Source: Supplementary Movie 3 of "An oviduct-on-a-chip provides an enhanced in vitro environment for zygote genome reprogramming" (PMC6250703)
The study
The authors build a two-compartment PDMS microfluidic chip, grow bovine oviduct epithelial cells on the porous membrane between the compartments, and test it as a place for in vitro fertilisation and early embryo culture, compared with conventional dishes and with zygotes from animals.

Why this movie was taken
It illustrates the in vitro fertilisation step on the chip. In vitro matured cumulus-oocyte complexes (COCs; round, dark) are in the apical compartment together with added bovine sperm. The compartment has square PDMS pillars (about 103 µm wide, 40 µm apart by design) meant to trap oocytes and embryos. In the fertilisation protocol, 27 COCs per chip and 1 million sperm per ml are used, under 5 µl/h perfusion; whether flow was on during filming is not stated. Single greyscale view, apparently transmitted light; no fluorescent marker is mentioned. No clock or scale bar; frame interval and time after sperm addition are not given.

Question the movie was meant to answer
What do the COCs and sperm look like and do while together in the apical compartment?

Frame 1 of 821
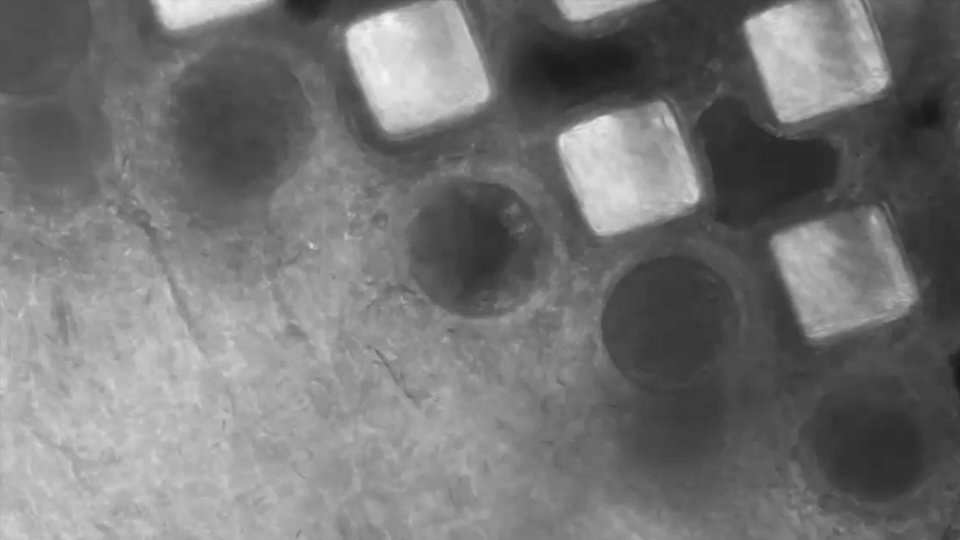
Bovine fertilisation is being staged here in an artificial oviduct lumen: matured oocytes have been stopped by a PDMS pillar fence, where added sperm can reach them. Each oocyte is a large cell, slightly wider than a pillar, and probably dark because bovine ooplasm is packed with light-scattering lipid droplets. The pale rim around the sharper ones fits the zona pellucida, and the hazy, granular material outside it is probably expanded cumulus with its hyaluronan-rich matrix.

In the oviduct, sperm must capacitate, cross the cumulus, bind and penetrate the zona, and fuse with the oocyte; the movie can test whether they reach and work at these surfaces on the chip.

At this moment most oocytes are round and lie along the edge of the array, at different focal depths. One has patchy ooplasm with a darker core, which could reflect uneven lipid or declining quality. A lobed dark body lies between three pillars and bends around a corner, probably an oocyte deformed by entering gaps narrower than itself; a pale band along one end may be its zona. Small flecks over the textured floor could be sperm, cumulus cells or debris. Only motion can separate them, so neither sperm activity nor fertilisation can be judged yet.

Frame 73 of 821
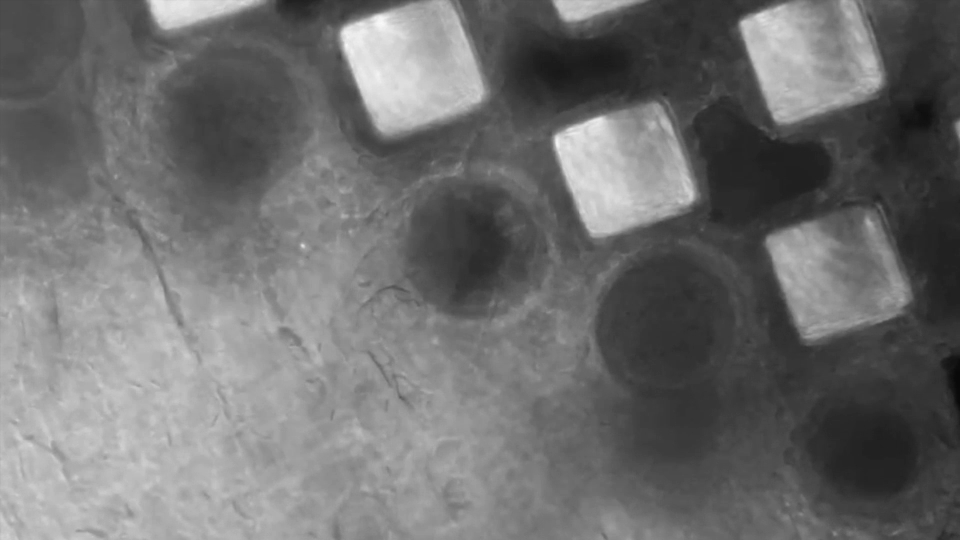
The oocytes are staying where the pillar fence stopped them, and their coats are intact as far as this view shows. Each keeps its place against its neighbouring pillars apart from slight shifts that refocusing could explain. The lobed body between three pillars also keeps its bent outline, so it is neither squeezing onward nor rounding up. It is probably wedged, with any perfusion too weak to move it over this interval.

The focal plane shifts near the end, so the patchy oocyte loses much of its bright flecking while its core stays dark. The flecks therefore lie at one depth, perhaps at the cell's edge, which weakens my earlier suggestion of declining quality.

The long dark lines over the floor stay put, and some exceed the roughly 70 µm of a whole bovine sperm; they are probably folds in the epithelium or membrane. A few rod-like flecks about 10 µm long behave differently. During the steady middle of the interval they creep toward the fence together, at about 0.3 µm per frame, while the floor texture stays still. They are probably sperm heads lying loose and being carried sideways by a gentle current, since they do not travel along their own length. No swimming sperm can be followed, nor one binding a zona.

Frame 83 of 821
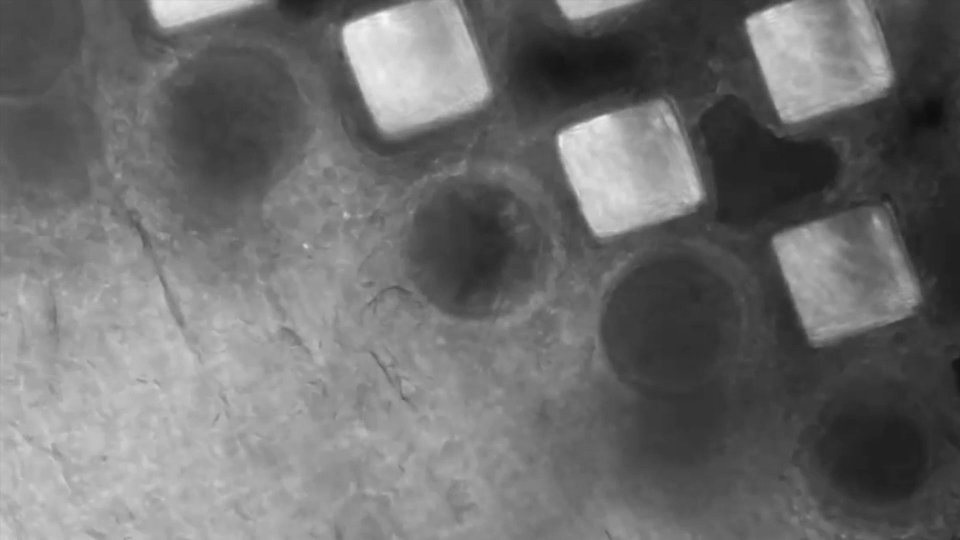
The oocytes and their coats did not visibly change over these few frames, so the fence is still holding them. Pillars, oocytes and the wedged lobed body all drift together, more on one side of the field than the other, as a slight change of focus or magnification would produce, so none of this is transport by flow or by sperm. The lobed body keeps its bend and its fit against the pillar corner, consistent with a wedged cell that is not being pushed through.

As the focus moves, the paired outline of the oocyte below the fence becomes a little clearer, which supports reading its pale rim as zona pellucida, while the folds over the floor soften. Faint wisps around the lobed body and the patchy oocyte alter from frame to frame. They could be cumulus matrix, or sperm, but none follows a continuous path, so sperm swimming or zona binding still cannot be shown.

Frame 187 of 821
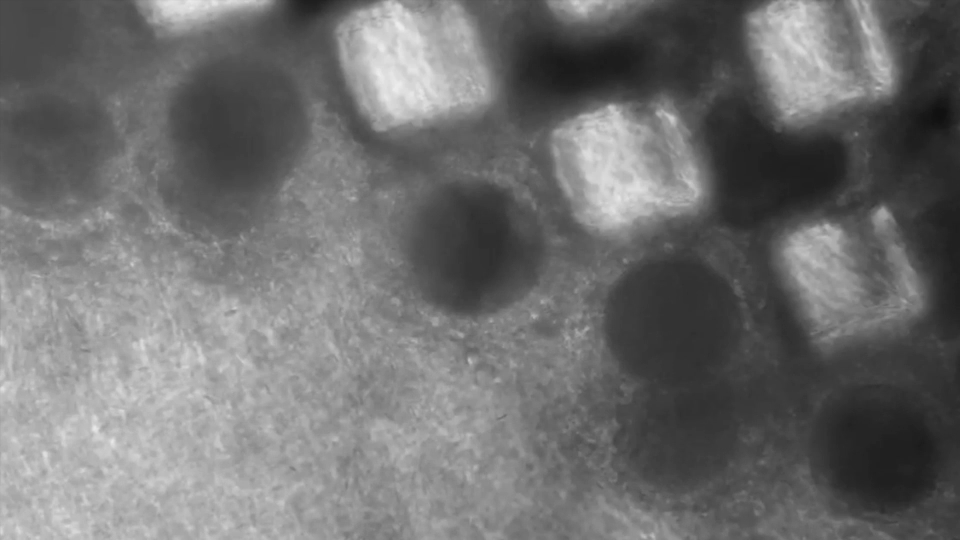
The oocytes are still held at the fence. What changes is the depth being viewed, so this interval reads as an optical section through the COCs. Partway through, the oocyte below the fence and the patchy one reach their sharpest outline: a thin, smooth edge that is probably the oolemma, with a pale zona band outside. Neither ooplasm shows a division or shrinkage, and the patchy cell loses its flecks but keeps its dark core as focus moves on.

The shadow beside the oocyte below the fence then resolves into another rounded oocyte at a different depth, and a similar body appears beneath the one further along the fence. The COCs are therefore stacked in depth, with granular, probably cumulus, material around them. The lobed body keeps its bend through several planes, supporting a wedged cell.

The folds fade while fine floor texture remains, so they lie at another depth. Short dark rods about 10 to 12 µm long keep sliding slowly toward the fence, two of them by about 13 to 15 µm within 18 to 26 frames, while the floor shifts by only about 1 µm. They are probably sperm near the floor carried by weak flow; none can be seen swimming.

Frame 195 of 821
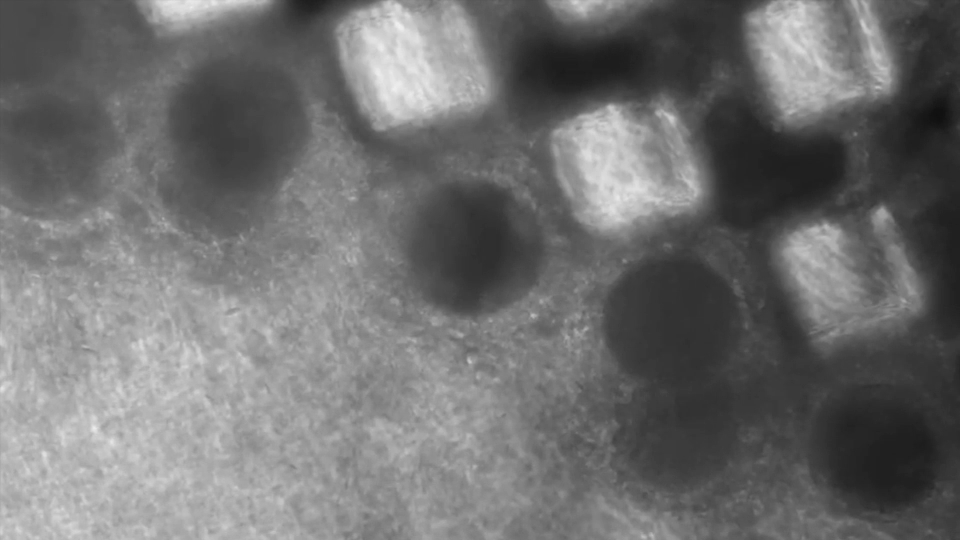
The COCs are at rest over this short interval. The focus is now nearly steady, so this stillness is better evidence than before. The oocytes keep their outlines and their places at the fence, and the lobed body keeps its bend. The pale, beaded material capping its end and lining the oocyte below the fence also stays fixed, grain for grain. It is probably cumulus cells or matrix still attached to the COCs, and the changing wisps I noted earlier there were more likely refocusing than sperm.

Over the open floor, a short dark streak fades while its surroundings stay sharp. Scaled against a pillar it is about 10 µm long, close to a bovine sperm head, while others nearby stay roughly in place with small contrast changes. These could be sperm tilting or leaving focus, perhaps some held by the head to the epithelium, as bovine sperm are in the oviduct reservoir. With no path to follow and no tail visible, that remains a guess.

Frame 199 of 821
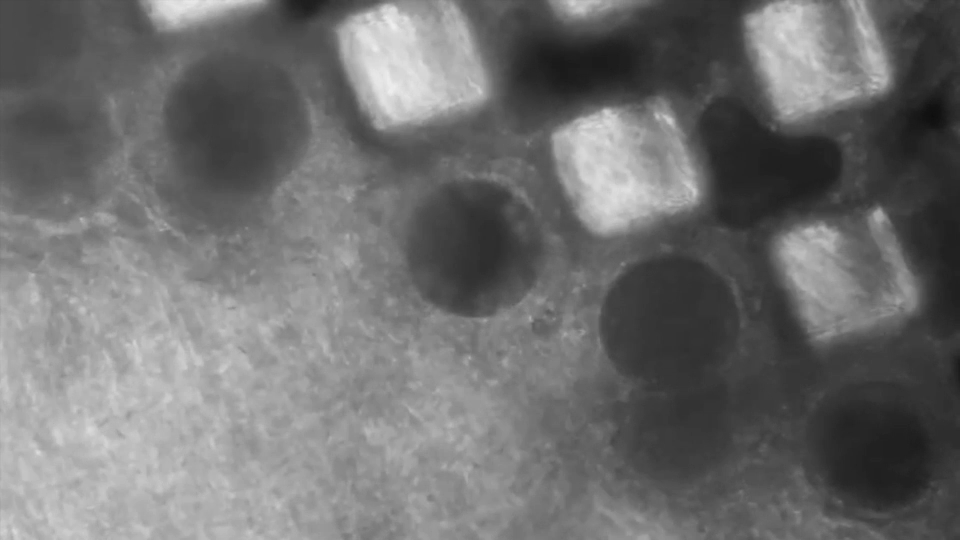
The COCs remain held at the fence, and the oocytes are not visibly moving or changing shape; a shift in focal depth accounts for this interval. Several oocytes gain crisp edges together while the epithelial floor blurs, so the view is probably moving away from the floor and toward the oocytes' widest level.

At this depth, the wedged body shows one smooth, continuous outline, notched where it meets the pillar corner, with no seam between its lobes. This favours a single oocyte bent around PDMS over two overlapping cells. Its beaded pale cap keeps its place, still probably cumulus material on or near the zona. The patchy oocyte regains lighter mottling just inside its sharpened edge, so that pattern depends on depth and probably reflects uneven peripheral ooplasm, not a developing change.

A small rounded body sharpens beside it, perhaps loose cumulus cells. The short streak over the floor is lost as the floor defocuses, so its disappearance is not evidence of swimming, and sperm activity remains unshown.

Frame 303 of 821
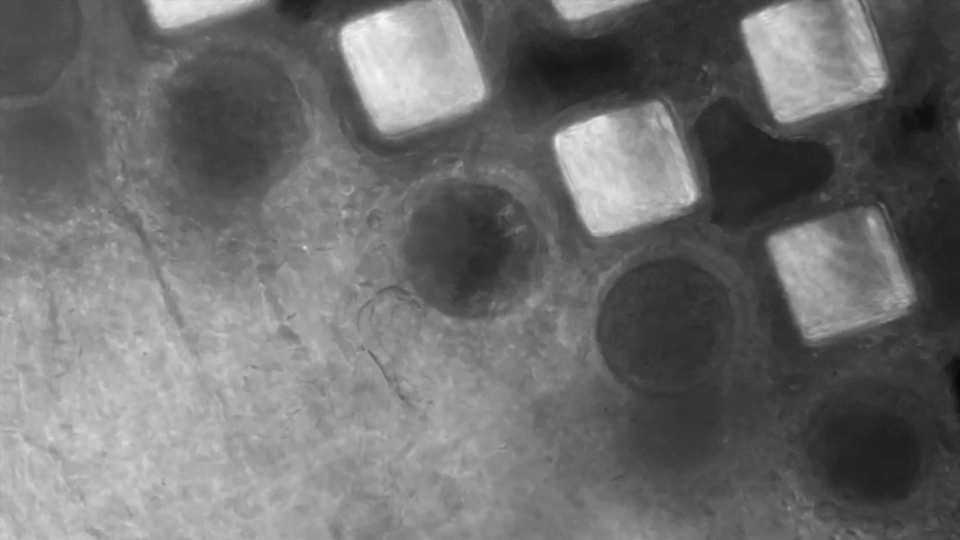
The oocytes keep their places at the fence and none divides or visibly shrinks. The gradual change is again one of focal depth, and it now exposes their coats. Around the oocyte below the fence, a broad, smooth concentric band separates from the dark ooplasm. Scaled to a pillar it is roughly 15 µm wide, about right for a bovine zona pellucida. A similar halo surrounds the patchy oocyte, with small rounded bodies outside it that are probably remaining cumulus cells. The zonae therefore look intact, as an oocyte needs for sperm binding.

The wedged cell's lower lobe goes from rounded to more angular as its beaded cap fades. A new level through a cell moulded by the pillars would explain this, though slight deformation is possible.

The long folds return in their old positions, so they are fixed structures; whether they lie on the epithelium or another chip surface is less certain than I suggested. Rods the size of a sperm head still creep toward the fence, one by nearly 20 µm. Near the deeper oocyte, two rods 10 to 12 µm long stay close together while a third appears beside them, changes tilt and is gone within about a dozen frames. These are probably sperm, some loosely held and one passing through the focal plane, but none can be followed to a zona.

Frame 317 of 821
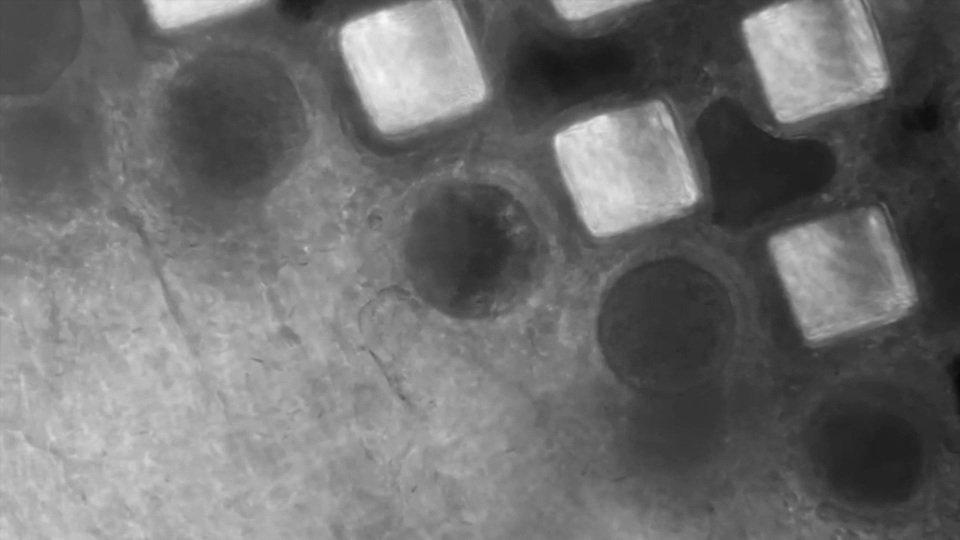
The oocytes remain at rest at the fence, with their coats still around them. Focus hardly changes for most of this interval, so the stillness is informative: the smooth zona-like band around the oocyte below the fence keeps its width, and the small rounded bodies beside the patchy oocyte, probably cumulus cells, stay attached in the same places. The wedged cell also keeps its angular outline and its notch at the pillar corner. That favours a fixed, moulded shape over continuing deformation, and suggests that any flow is too weak to push it onward.

Only at the end does the depth shift slightly, which crisps the oocyte edges farther along the fence and softens the long folds.

Short dark rods over the open floor can be followed from frame to frame here. Some creep a few micrometres toward the fence and turn slightly while the folds beside them stay still. They are probably sperm carried by a slow current or nudged as they touch the floor. None advances along its own length or reaches a zona, so swimming and binding remain unshown.

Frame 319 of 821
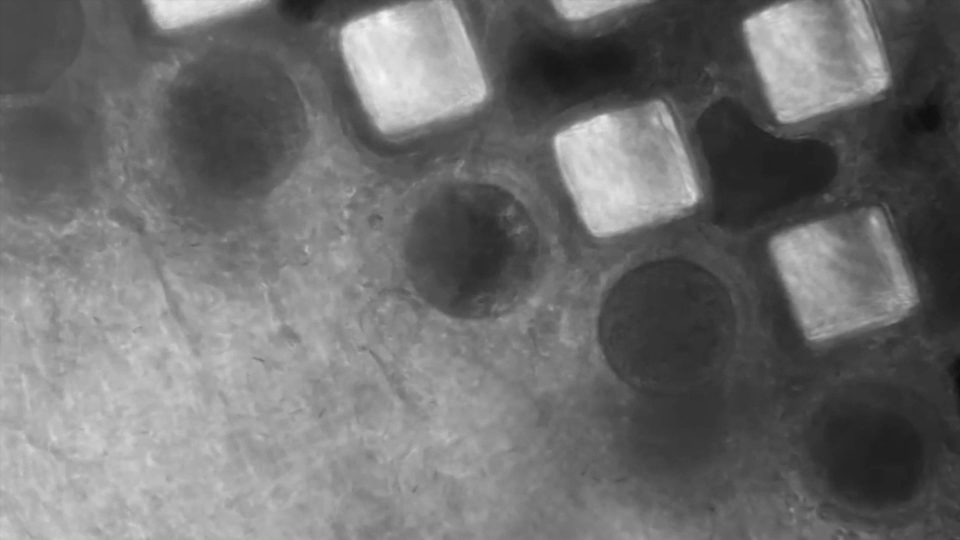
The COCs did not visibly change over these two frames. The oocytes keep their outlines and their places at the fence, and the slight softening of the floor folds and of the oocyte edge farthest along the fence is a small continuation of the focus shift.

The wedged cell keeps its bend, and its dark ooplasm stops short of the pillar corner. Scaled to the pillar, that gap is roughly 10 to 15 µm, about the width of the zona-like band on the neighbouring oocyte. The zona may therefore still lie between cell and PDMS, passing the bend to the ooplasm, although a sloping pillar edge could leave the same gap.

One short dark streak over the open floor stays in the same place in both frames. It could be an attached sperm or debris, but it is not swimming across this interval, and no sperm can be followed to an oocyte.

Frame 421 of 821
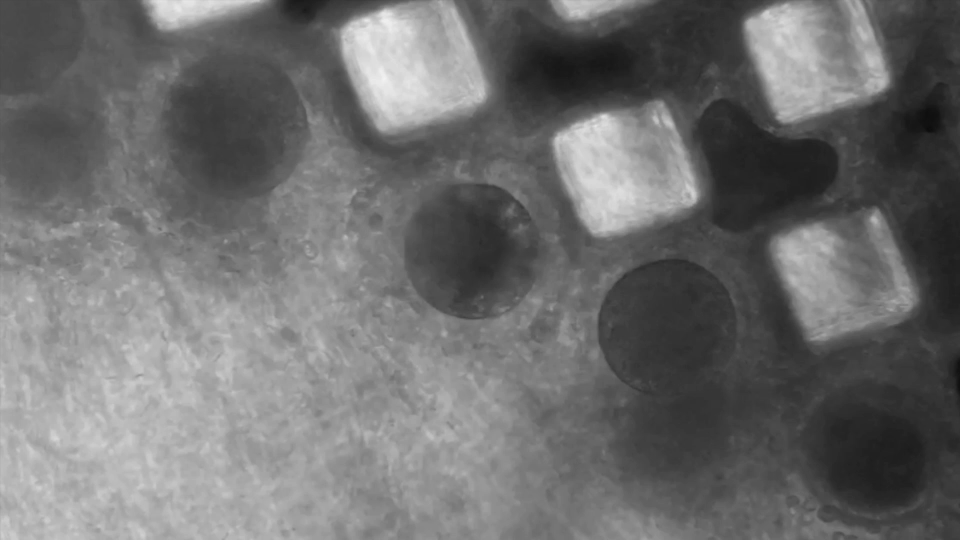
Sperm are active beside the resting oocytes, and one can now be followed as it swims. Late in the interval, near the deeper oocyte below the fence, a dark rod about 11 µm long advances roughly 32 µm in 16 frames, pointing along its path. It alternates between dark and faint as it goes. A flat bovine sperm head rolling about its long axis would look like this, and rolling is known to help bovine sperm swim steadily along walls (PMC8387022). Other rods only creep toward the fence, at about 0.35 to 0.45 µm per frame, even when not pointing that way, and are probably inactive sperm or debris in a weak current.

The oocytes remain intact at the fence, with no visible cleavage or shrinkage. After an early focus change, each outline is smooth and nearly circular, so the dark ooplasm looks well filled. The first polar body, expected after maturation, is not resolved. The patchy oocyte's pale mottling persists at its periphery, and the wedged cell does not move further into the gaps, again favouring a fixed, moulded shape.

Small rounded bodies along the coats, about 10 µm across, are consistent with cumulus cells left in loosened matrix. No sperm is seen binding a zona.

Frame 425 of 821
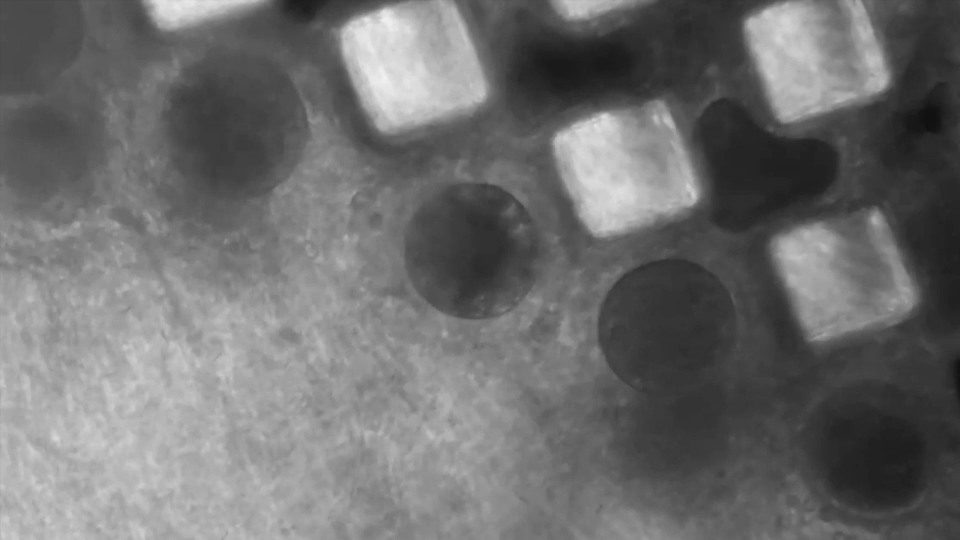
The COCs did not visibly change over these four frames. The oocytes stay at rest against the fence, the wedged cell keeps both lobes and its notch at the pillar corner, and the patchy oocyte keeps its peripheral pale mottling in the same places. Such a short interval only confirms that nothing is rapidly pushing or deforming these cells.

Fine detail briefly washes out of the oocyte edges, the cumulus-like bodies and the PDMS together, then partly returns, so this is a loss of image sharpness and not a change in the zona or cumulus. The small bodies beside the oocyte farthest down the fence become harder to see, but that is no sign that they have detached.

The tiny dark streaks over the floor fade in the same way, so their disappearance here does not mean that sperm have left. No sperm can be followed across so short and blurred an interval, and zona binding remains unshown.

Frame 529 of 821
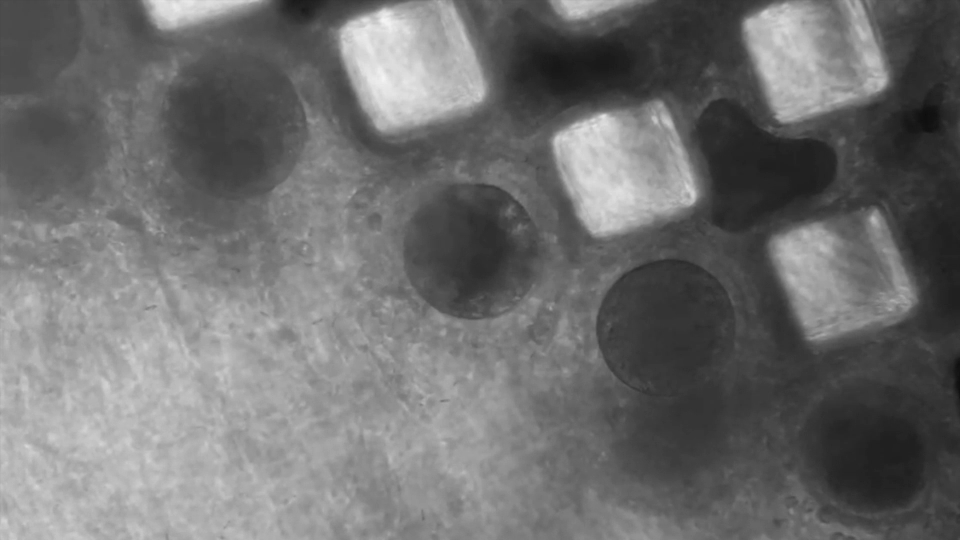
Sperm show two kinds of behaviour over the floor while the oocytes stay at rest and uncleaved at the fence. Some swim: one dark rod advances about 15 µm along its own length in 8 frames, and another covers about 18 µm in 6 frames late in the interval. Both keep the size of a bovine sperm head, about 10 µm, and both fade from view soon afterward, as a sperm leaving the focal plane would.

Below the patchy oocyte, a similar rod persists through nearly the whole interval. It first creeps about 13 µm toward the fence, then almost stops, and meanwhile turns slowly through roughly 50 degrees. The early movement matches the slow shared drift of other rods. The stop suggests that it has caught on the epithelium or on loose matrix, perhaps by its head, as bovine sperm do in the oviduct. The turn is too smooth and slow to show a beating tail, so it may equally be an immotile sperm or debris.

The oocyte edges stay sharp and the cumulus-like bodies keep their places; the small body between the patchy oocyte and its neighbour is clear again, so it had not detached. No sperm is seen binding a zona.

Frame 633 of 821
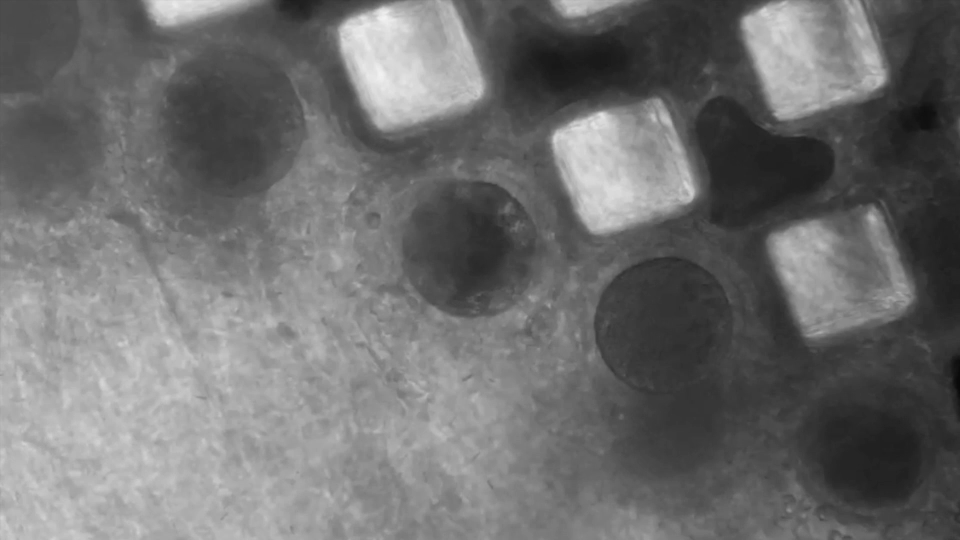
Sperm continue to arrive, stop and turn over the floor, while the oocytes stay at rest and uncleaved at the fence. The lasting rod below the patchy oocyte bends slightly, stays near the same spot for several tens of frames, then fades there as focus changes. A second rod sharpens roughly 33 µm away before the first is fully gone, so these are two objects and not one that moved. The second turns and bends in place over about 20 frames, as a flexible sperm held at one point might, though no full tail is resolved.

Farther from the patchy oocyte, another rod advances about 20 µm in 10 frames, then a rod of the same size stays at the end of that path with a new tilt. This is probably one swimming sperm that reached the epithelium and was held there, at least briefly.

The floor folds sharpen gently with depth, while the oocyte below the fence shows more texture in its ooplasm and faint concentric banding in its zona-like coat. The tiny shift of the oocytes is shared by the pillars, so flow is not carrying them. The wedged cell keeps both lobes and its notch, again favouring passive moulding. No sperm is seen binding a zona.

